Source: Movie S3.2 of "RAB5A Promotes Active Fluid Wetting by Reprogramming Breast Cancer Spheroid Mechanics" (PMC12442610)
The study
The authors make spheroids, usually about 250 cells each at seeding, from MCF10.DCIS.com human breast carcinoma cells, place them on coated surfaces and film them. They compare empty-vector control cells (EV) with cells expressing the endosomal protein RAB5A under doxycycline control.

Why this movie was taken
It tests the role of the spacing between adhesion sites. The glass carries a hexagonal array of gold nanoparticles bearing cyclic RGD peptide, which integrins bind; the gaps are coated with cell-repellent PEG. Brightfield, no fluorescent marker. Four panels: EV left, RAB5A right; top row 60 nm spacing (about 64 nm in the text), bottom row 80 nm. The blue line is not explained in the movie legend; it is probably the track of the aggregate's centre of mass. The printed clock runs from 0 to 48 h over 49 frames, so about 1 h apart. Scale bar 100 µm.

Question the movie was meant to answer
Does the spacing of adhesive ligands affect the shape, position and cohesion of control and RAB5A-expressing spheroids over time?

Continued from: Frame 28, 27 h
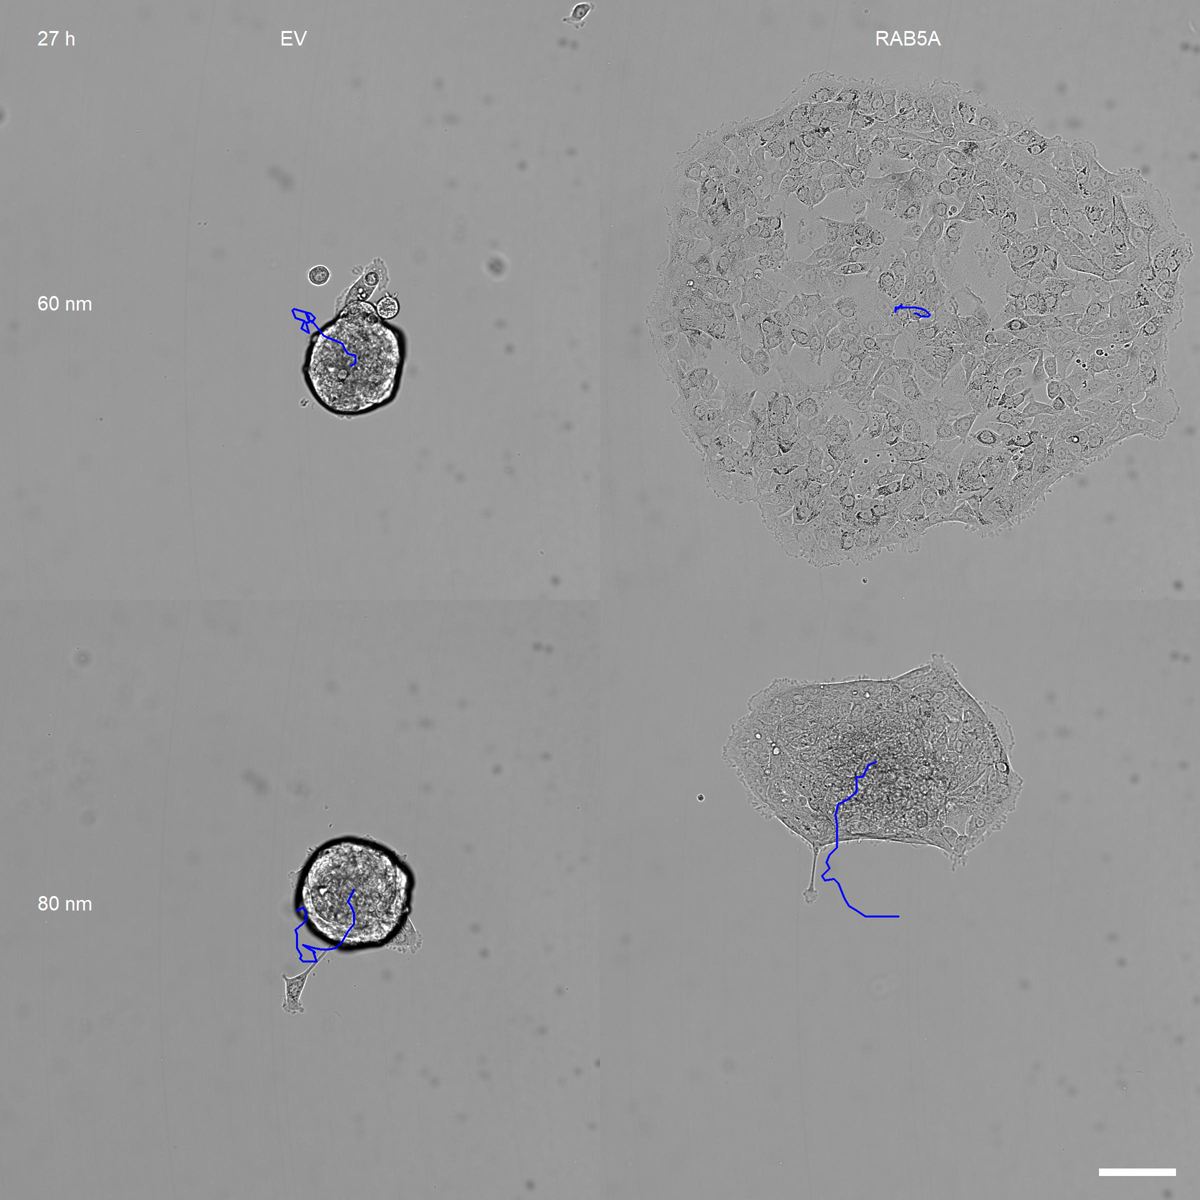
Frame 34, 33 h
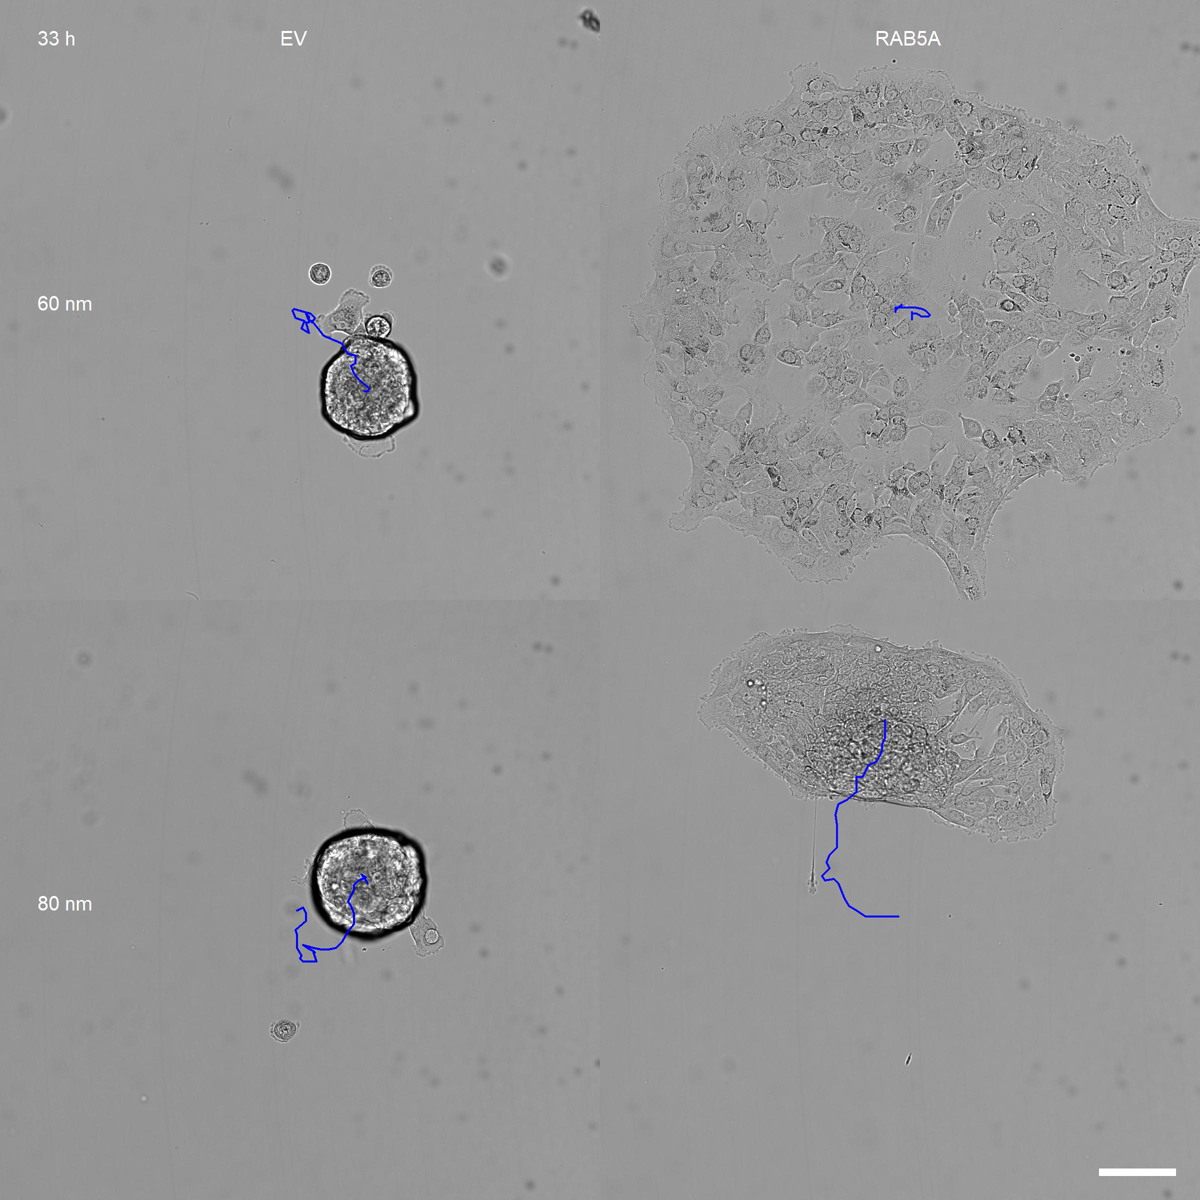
At both spacings RAB5A cells now appear to pull hard against their neighbours as well as the glass. At 60 nm, the sheet has lost its even margin: from about 30 to 31 h a multicellular finger grows out past the panel edge, leaving deep concave arcs beside it. Leader-like cells probably pull it out while tensed actin cables hold the arcs. Cells elongate around widening smooth areas, but the sheet stays connected.

At 80 nm, the RAB5A spheroid lengthens to about 475 µm while its centre advances nearly 60 µm. One flank becomes as thin and stretched as the 60 nm sheet, while a dense mound sits at the smooth, retracting rear. My earlier reading of steady mound thinning was too simple; rear contraction probably gathers cells there. The second tail becomes a 120 µm thread, its tip still anchored.

EV spheroids stay round. At 80 nm, the crawled-out cell loses its tether and rounds up, for division or from weakened adhesion. On another side two or three marginal cells spread together on the glass while still attached to the body, and one of them is rounded at 33 h. At 60 nm, the body moves about 40 µm toward a small new lamella, so traction may contribute here.

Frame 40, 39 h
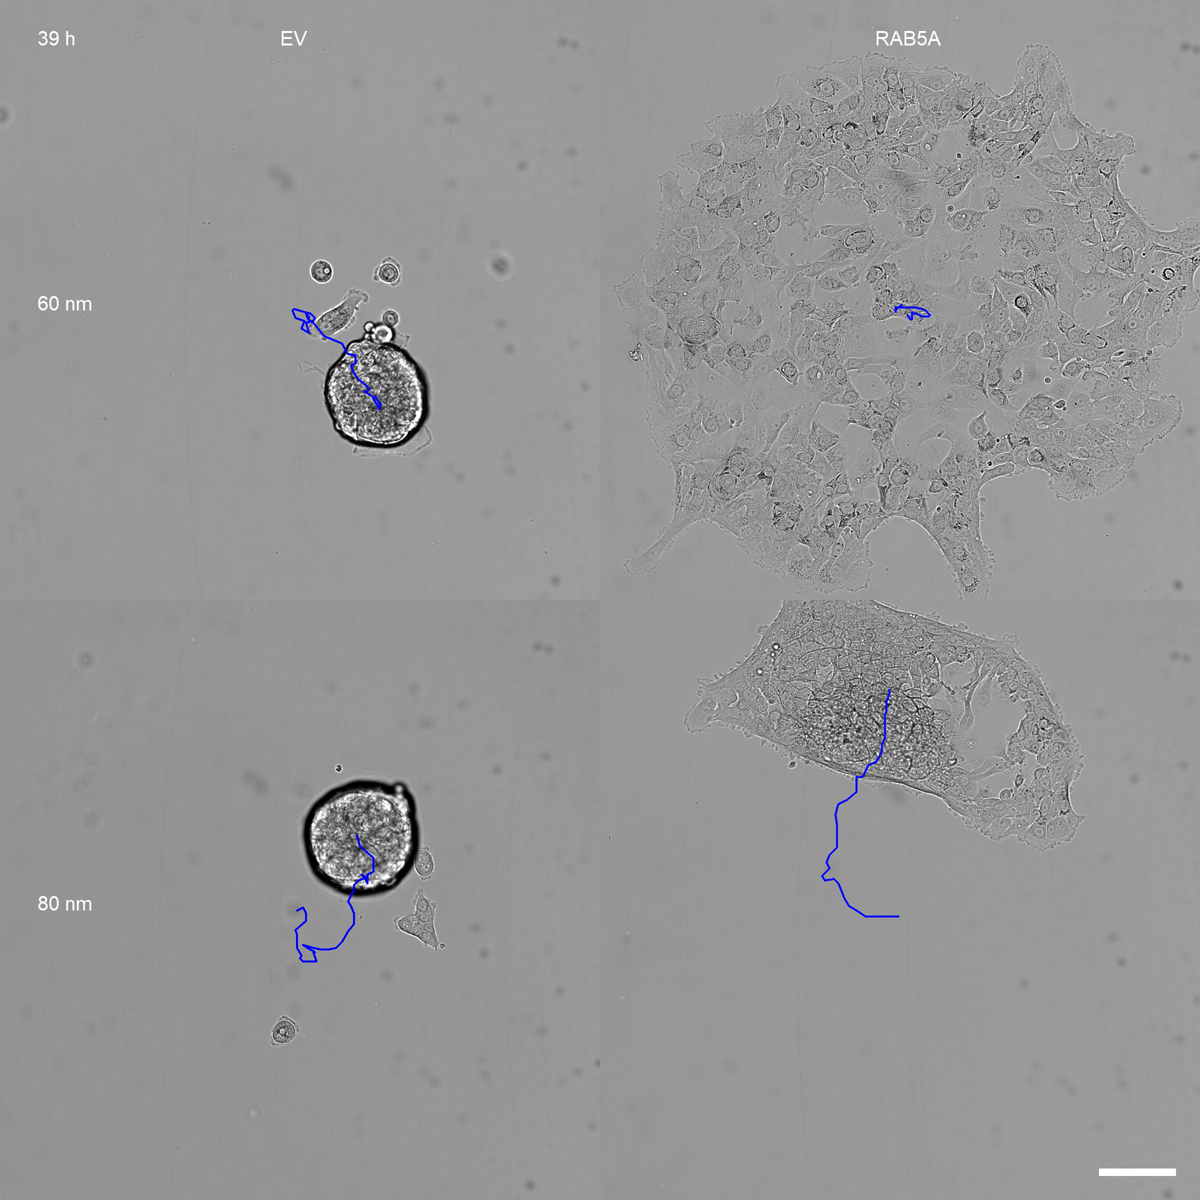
At 80 nm the RAB5A aggregate now tears internally without scattering. In the thin flank, a patch that very flat cells still covered at about 35 to 37 h opens into a clear area by 39 h, crossed by thin strands and still enclosed by marginal cells; cells there are probably pulled apart faster than the dense mound resupplies them. One end narrows into a horn between concave edges, and the rear stays taut, probably along an actin cable. The second tail snaps between 35 and 36 h: its thread vanishes, but its foot stays on the glass at 36 h before detaching by 37 h, so the thread gave way before the adhesions did. The front reaches the panel border, so total spreading and centre movement are no longer reliable.

At 60 nm, the RAB5A sheet sends out a second, thinner finger, about 100 µm long by 39 h, while its smooth areas stop widening.

EV bodies remain round. At 80 nm, the body moves about 65 µm and leaves behind a cluster of four or five cells, joined to it by a thin tether at 38 h and free by 39 h. The cell that was round at 33 h is replaced by two side by side at 34 h, so division probably adds to this cluster. The lone cell that rounded up earlier has neither divided nor fully respread, making weak adhesion the better explanation for it. At 60 nm, the body has moved off its flattened cell.

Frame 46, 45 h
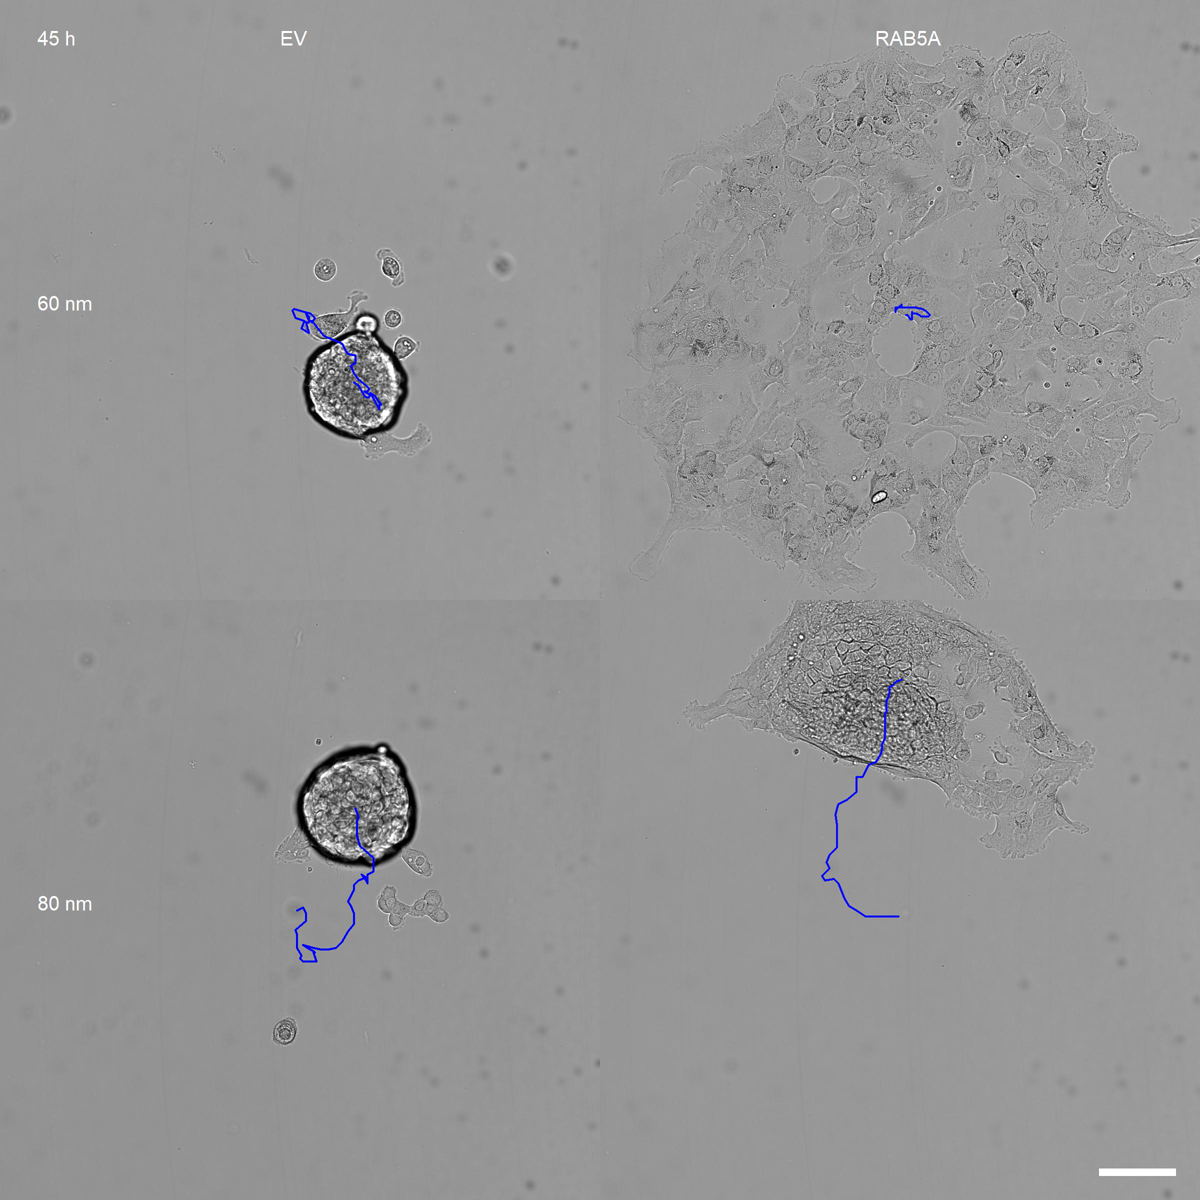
The RAB5A sheet at 60 nm now perforates where it is thinnest: near its centre a slit opens at about 41 h between two very flat cells, widens to about 55 µm by 42 h and becomes a round, sharply rimmed gap some 75 µm across by 44 h. The rounded rim suggests tension around a real opening onto bare glass, and a few smaller openings, about 25 to 35 µm, appear elsewhere. Not every pale patch is a hole: a round one nearer the margin still contains a nucleus, so it is a very thin cell. One bright, rounded cell could be dividing or dying. The sheet nevertheless stays connected.

At 80 nm, RAB5A cells instead partly refill the torn flank, where the clear area shrinks to less than half and cell bodies now occupy it. Resupply or respreading can evidently catch up for a time. New fingers extend at its far end.

Both EV bodies remain round. At 60 nm, the spheroid reverses by about 30 µm, leaving its lamellar cell extended behind it, which weakens my traction explanation. At 80 nm, it moves about 40 µm while another marginal cell flattens beside it; the detached cluster stays together on the glass without spreading into a sheet.

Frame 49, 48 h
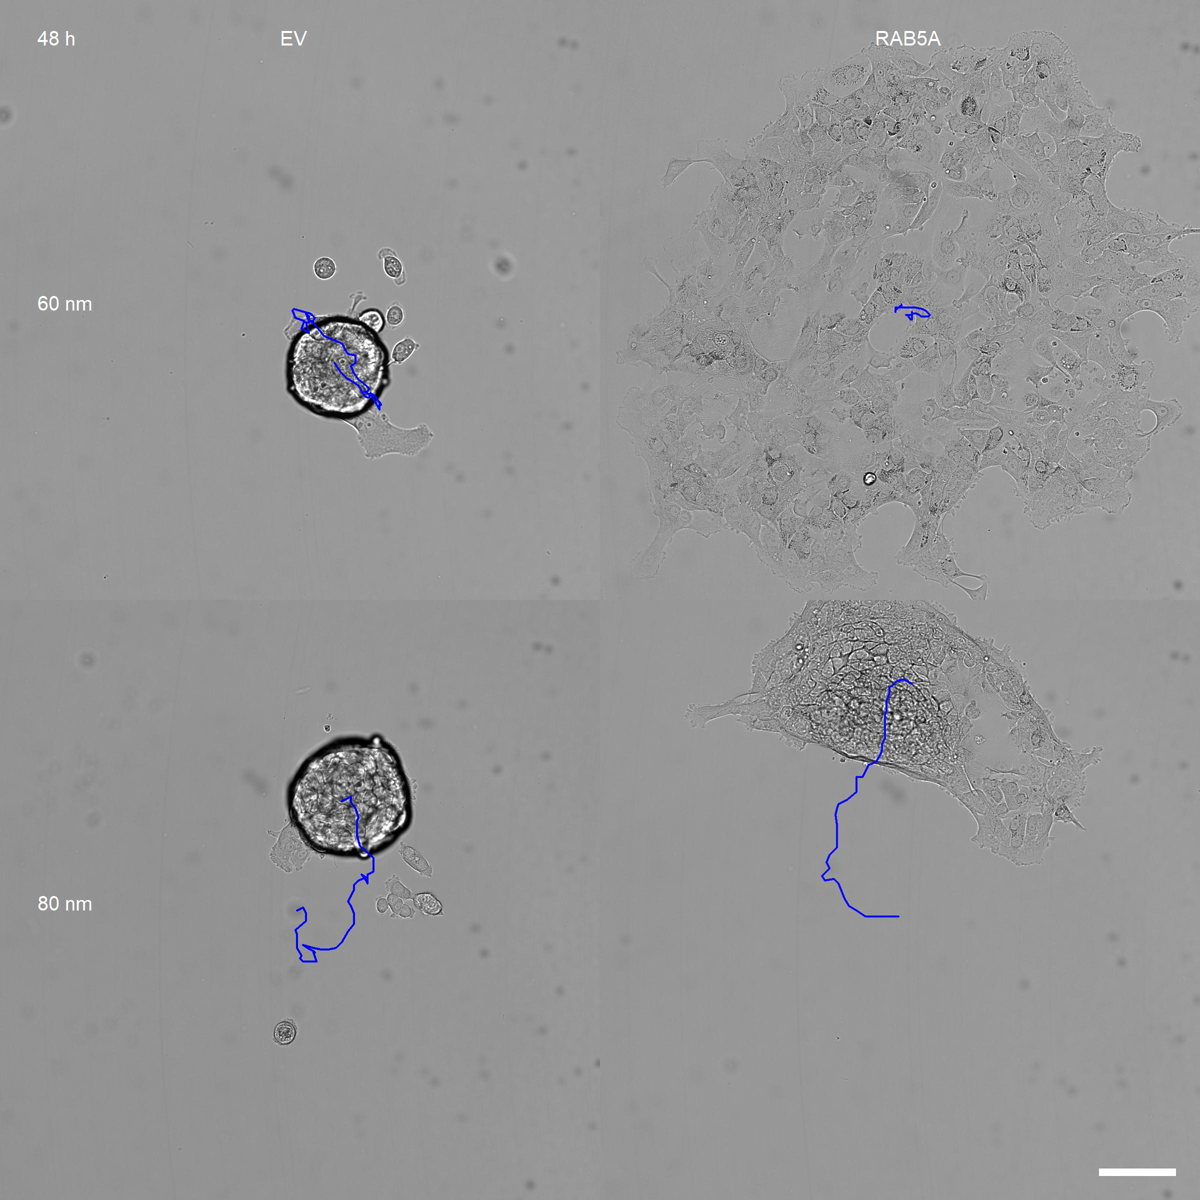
RAB5A aggregates end the movie spread at both spacings, with openings that change size but do not break them up. At 60 nm, the central gap is still open and rimmed at 48 h but has narrowed to about 50 by 60 µm as neighbouring cells push into one side, so the perforation is local and partly closing rather than the start of break-up. At the margin, one leading cell pulls ahead and a new round opening of about 30 µm forms behind it. Concave bays persist between outer fingers. The bright rounded cell shrinks to a small body with no visible daughters, favouring death over division.

At 80 nm, the flank clears again beside the dense mound, so the refilling I described was itself temporary. The taut rear and opposing horns remain, and cells stay connected.

Both EV bodies remain compact. At 60 nm, the body shifts another 30 µm or so away from its broadening lamellar cell; at 80 nm, a marginal cell spreads further without flattening the body. Control cells can therefore grip either surface, but cohesion dominates. For these four spheroids, RAB5A determines whether spreading occurs, while wider spacing mainly slows and limits it.

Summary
Each spheroid balances cohesion and cortical tension, which round it up, against integrin-based adhesion and protrusion, which flatten it. In both EV spheroids cohesion wins for 48 h: single cells grip the glass, and some cells, including a small cluster at 80 nm, detach, but the bodies stay compact. RAB5A tips the balance. At 60 nm, a lamellar skirt is present at 0 h, the body flattens by about 2 h, and by 9 h it is a thin sheet about 530 by 500 µm wide. Spreading slows after 15 h and nearly plateaus by 27 h, at about 700 µm. The sheet then sends out fingers from about 30 h, and from about 41 h a central gap opens between very thin cells, reaching about 75 µm and then narrowing, without scattering. At 80 nm, RAB5A cells first move as a tall body with a frontal lamella, then spread from about 12 to 27 h. By 39 h this aggregate has a thin, torn flank and a dense, taut rear. Faster integrin and cadherin traffic is a plausible mechanism, but it was not imaged.

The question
Partly answered. Shape depends strongly on RAB5A: at 9 and 27 h, EV is round at both spacings while RAB5A spreads. Spacing changes the RAB5A response: at 9 h the 60 nm aggregate is a sheet and the 80 nm one is still tall. Position differs too: by 27 h the RAB5A centre has moved about 200 µm net at 80 nm but only about 20 µm at 60 nm, whereas EV bodies wander about 80 µm at both spacings. RAB5A cells stay connected at 39 and 48 h despite gaps, but junctions and forces are not measured. With one spheroid per condition, an unknown settling time and the 80 nm RAB5A aggregate reaching the panel border by 39 h, the movie shows differences, not their reliability.

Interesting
1. The 80 nm RAB5A aggregate travels with a broad lamella ahead and a dense mound behind. In other work, partially wetting aggregates crawl like giant keratocytes, so intermediate adhesion may favour whole-aggregate migration. Moderate confidence. Test: a graded spacing series with many spheroids in a larger field, plus myosin imaging.

2. The 80 nm RAB5A aggregate trails two tails in succession. The first lets go at about 20 to 21 h; a new foot about 100 µm away then anchors a second, whose thread snaps between 35 and 36 h and leaves the foot briefly on the glass. Some adhesions therefore hold under load for many hours despite sparse ligand. The anchoring is likely; its cause (mature adhesions, a local ligand defect or matrix the cells deposit) is unknown. Test: label paxillin and fibronectin, and map the gold particles.

3. EV bodies shift without spreading, often away from their flattened cells; at 80 nm the net shift reaches about 155 µm. Hidden basal protrusions, rolling or fluid drift could explain this. Low confidence in active crawling. Test: image basal actin, track beads in the medium, and block integrins or Arp2/3.

